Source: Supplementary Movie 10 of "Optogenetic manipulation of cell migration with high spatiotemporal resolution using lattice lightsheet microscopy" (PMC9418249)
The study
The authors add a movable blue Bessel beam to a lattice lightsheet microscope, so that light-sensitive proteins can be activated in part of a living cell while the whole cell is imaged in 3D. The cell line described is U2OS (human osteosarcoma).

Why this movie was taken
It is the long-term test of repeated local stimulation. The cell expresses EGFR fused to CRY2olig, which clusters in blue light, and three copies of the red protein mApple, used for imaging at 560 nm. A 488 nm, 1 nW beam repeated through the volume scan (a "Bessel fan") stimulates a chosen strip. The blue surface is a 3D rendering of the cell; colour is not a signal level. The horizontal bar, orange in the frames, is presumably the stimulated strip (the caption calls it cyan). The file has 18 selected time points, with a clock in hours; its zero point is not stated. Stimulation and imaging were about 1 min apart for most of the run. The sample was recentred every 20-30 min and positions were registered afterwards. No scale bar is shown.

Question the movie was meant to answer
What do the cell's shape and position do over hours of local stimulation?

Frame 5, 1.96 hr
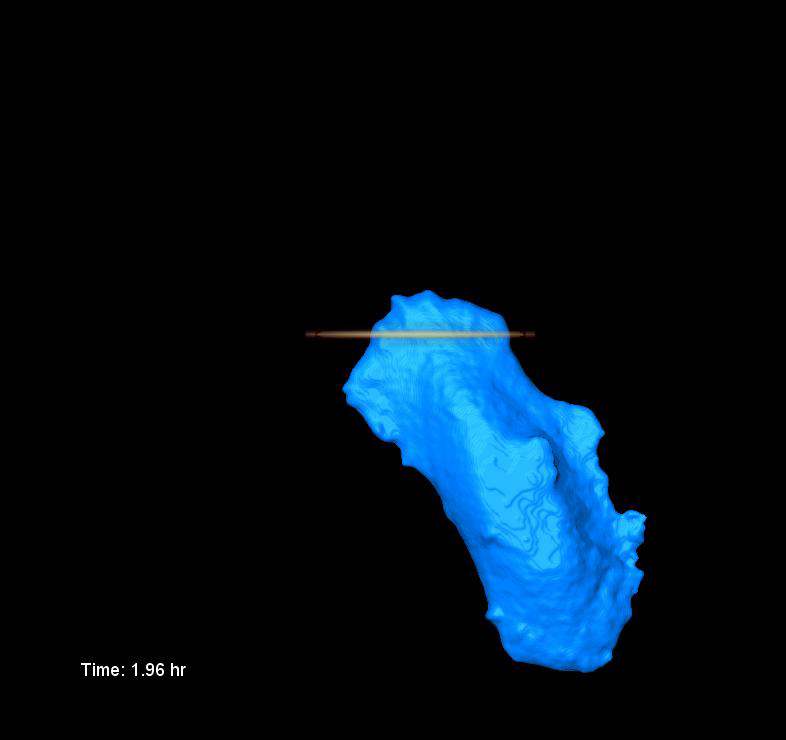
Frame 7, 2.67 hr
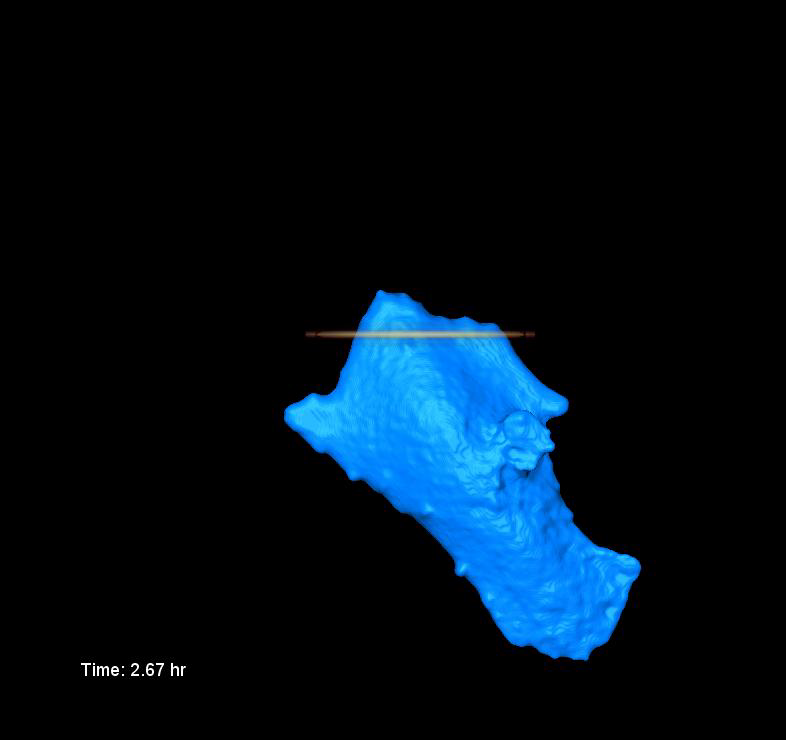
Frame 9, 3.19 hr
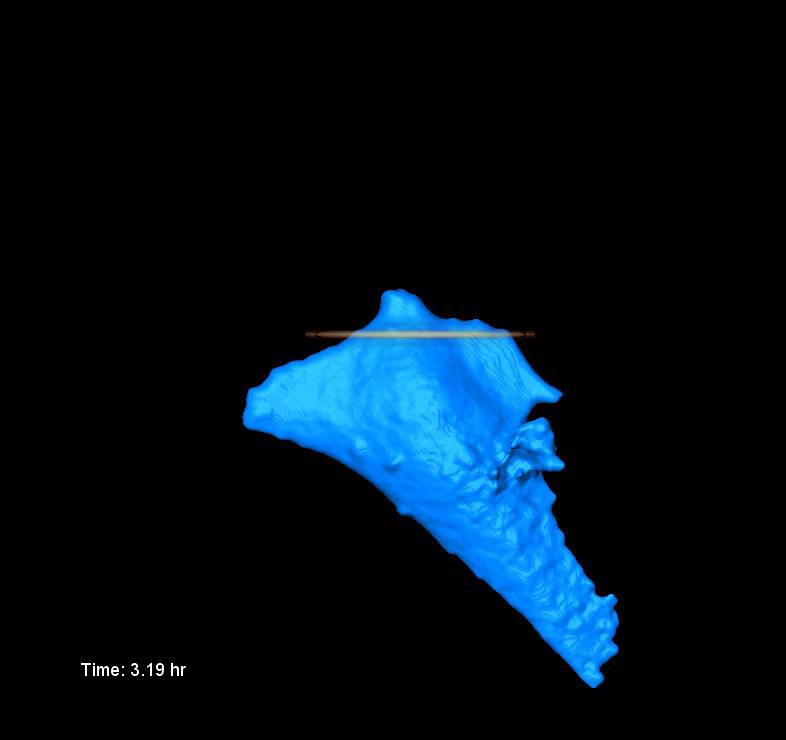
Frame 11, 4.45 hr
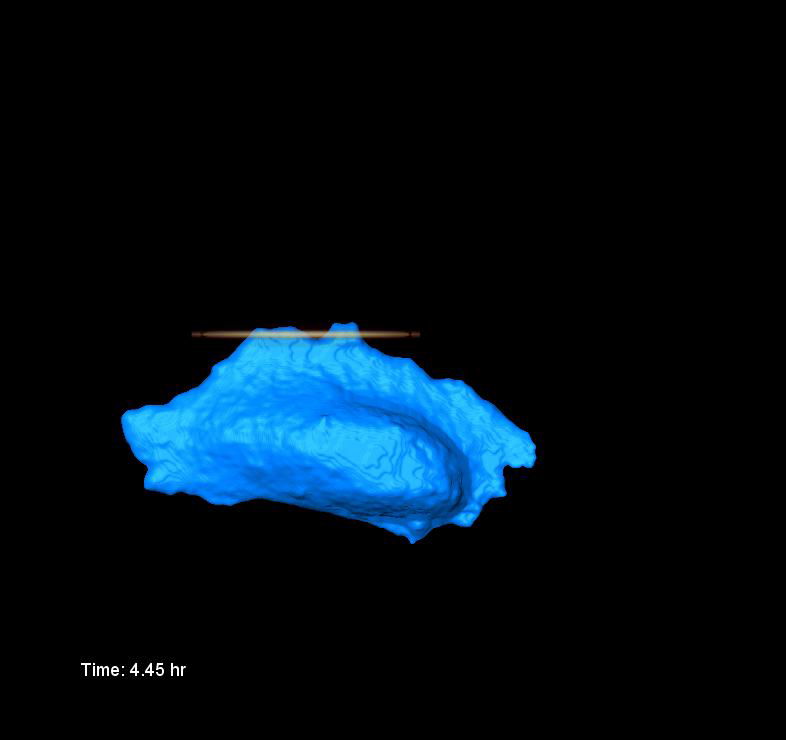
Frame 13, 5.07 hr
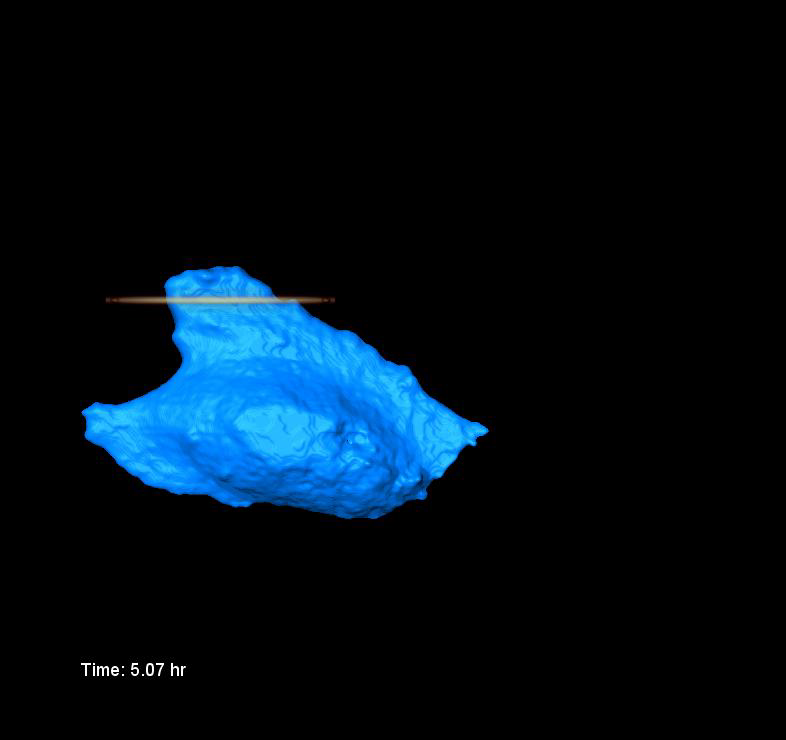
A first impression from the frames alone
The front seems to be on a leash: it stops a similar short distance past the strip and moves on mainly when the strip moves. Seen: after the strip is moved forward at 1.50 hr, the foremost edge passes it by roughly a fifth of the bar length by 1.96 hr, then holds near that overshoot until 3.19 hr while the strip stays put. After the reset at 4.45 hr, the strip steps forward at 5.07 and 5.52 hr. The front steps by nearly the same amount each time and regains a similar overshoot (eye estimates). Established: receptor clusters and lipid or GTPase signals spread and decay over a finite distance. Inference: the overshoot may measure how far protrusive signalling reaches from clustered EGFR, so the stall of 1.96-3.19 hr could be a position limit rather than adaptation. The strip may instead have been placed a fixed distance behind the edge, which would create the later match but not the long hold beside an unmoved strip.

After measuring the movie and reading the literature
Cell front pauses, but leash is unproven
In one cell the front really pauses about 7 micrometres ahead of the blue-light strip for over an hour, but the strip was hand-placed to follow the cell and the gap varied about fivefold, so this recording does not show that the strip holds the front back.

The tests that would decide this cannot be run on these data: there is one cell, no unlit control, no signalling reporter, and no strip move made independently of the cell. The idea under test is that the front of a light-stimulated cell stops a fixed distance past the strip because the protrusive signal reaches no farther.

The pause is real. In five consecutive frames, 1.96 to 3.19 hr, the tip is 40-46 px (about 7 um) ahead of an unmoved drawn strip. The stack-by-stack Movie 9 of the same cell shows a flat edge over stacks 121-187, while the same measurement detects clear bursts elsewhere.

A constant distance is not established. Overshoot spans 12-59 px over 17 frames, although 14 lie within 27-48 px and the 59 is a single thin spike. The front also slips slowly back over stacks 188-256 beside a strip drawn at the same y.

Movie 8 dates three early strip moves. Before two of them the edge was already advancing; before the first it barely moved. With Movie 8's line, the tip was then 58 and 62 px ahead, farther than in the later stall. This does not survive a change of source: with Movie 10's strip the tip at stack 90 was about 47 px ahead, close to the stall. The two movies differ by about 40 raw px at stack 101, so I do not treat that test as decisive. A left lobe also grew about 22 um, 12-16 um behind the strip line, but clusters may have moved into it.

The match between front and strip has a simple explanation. The authors moved the sample by hand 'while maintaining the same stimulated area in the cell'. A strip put back on the front will look followed. That this happened at every step is inferred. It does not explain the pause, whose cause is untested: reorganisation around a new lobe and a tail that later shortens, adaptation as seen for Rac in HL-60 cells, and a reach limit all remain possible.

A reach of several micrometres would be ordinary. The source reports clustering bands 4-5 times wider than the beam, and Rac1 and Cdc42 gradients decay over 8-10 um in HeLa cells. Registration at stack 261 is also uncertain by about 22 px.

I rate operator-following as the cause of the match at 75%, and a true position limit at about 12%.

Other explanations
Position limit set by signal reach (about 12%). For: the tight hold; with Movie 10's strip no early overshoot clearly exceeds it; CRY2olig clustering bands are 4-5 times the beam width, about 7-32 um, so a reach of several um is plausible. Against: retreat beside an unmoved drawn strip, range 12-59 px, lobe growth 12-16 um behind the line, and Movie 8 timing.

Cell reorganisation (new lobe, attached tail that later shortens) as the cause of the pause: about 50%, not tested. It is compatible with operator-following, which explains the match and not the pause.

Adaptation or local negative feedback as the cause of the pause: about 20%, not tested. For: sustained PIP3 but transient Rac in HL-60 cells under opto-PI3K. Against: none measured here; lobe growth is at a different site.

Registration or drawing artefact (about 10% as main cause of the strip staying at one y). At stack 261 Movie 10 implies a jump near (108,196) raw px and image correlation gives (144,164), about 22 Movie 10 px in y. Within-frame overshoot is unaffected unless the strip is drawn wrongly; Movies 8 and 10 differ by about 20-40 raw px (2-5 um).

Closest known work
Nearest: PMC9418249 (source, opened). Same cell and series; states that the stimulated area is maintained and that clustering spreads. It does not measure edge-to-strip distance.
PMC10553818 (opened, passages): opto-PI3K in HL-60 with computer-updated spots; cells turn continuously when the spot is re-targeted; local negative feedback on Rac. Different cell and tool.
PMC6240110 (opened, passages): Cdc42 and Rac1 gradients in HeLa decay over 8.3 and 9.6 um, similar in length to the overshoot; no EGFR, no stall.
PMC12852791 (opened, passages): closed-loop opto-TIAM1 guidance in HT1080 for over 10 h; no edge-to-light distance in the passages read.
Left as new: only a measured pause of one cell's front; no mechanism.

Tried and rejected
- Fig. 5 minutes used as Movie 9 stack labels: shapes did not match; front-profile matching gave about 1.1 Fig. 5 minutes per labelled minute.
- Whole-silhouette matching failed for frames 12, 13 and 16 because the rear is dim; replaced by front profiles.
- A front jump at stacks 302-332 was a neighbouring bright object joined to the mask; removed by excluding left columns.
- Positive control: the same edge measure shows bursts at stacks 84-90, 313-345 and 373-395, so the flat stall is not insensitivity.
- My first version treated the early overshoot of 58-62 px as decisive. It holds only with Movie 8's line and fails with Movie 10's, so I withdrew that weight.
- Searches for a front held at a fixed distance from a light strip gave no match; ten titles or fewer per search, not exhaustive.

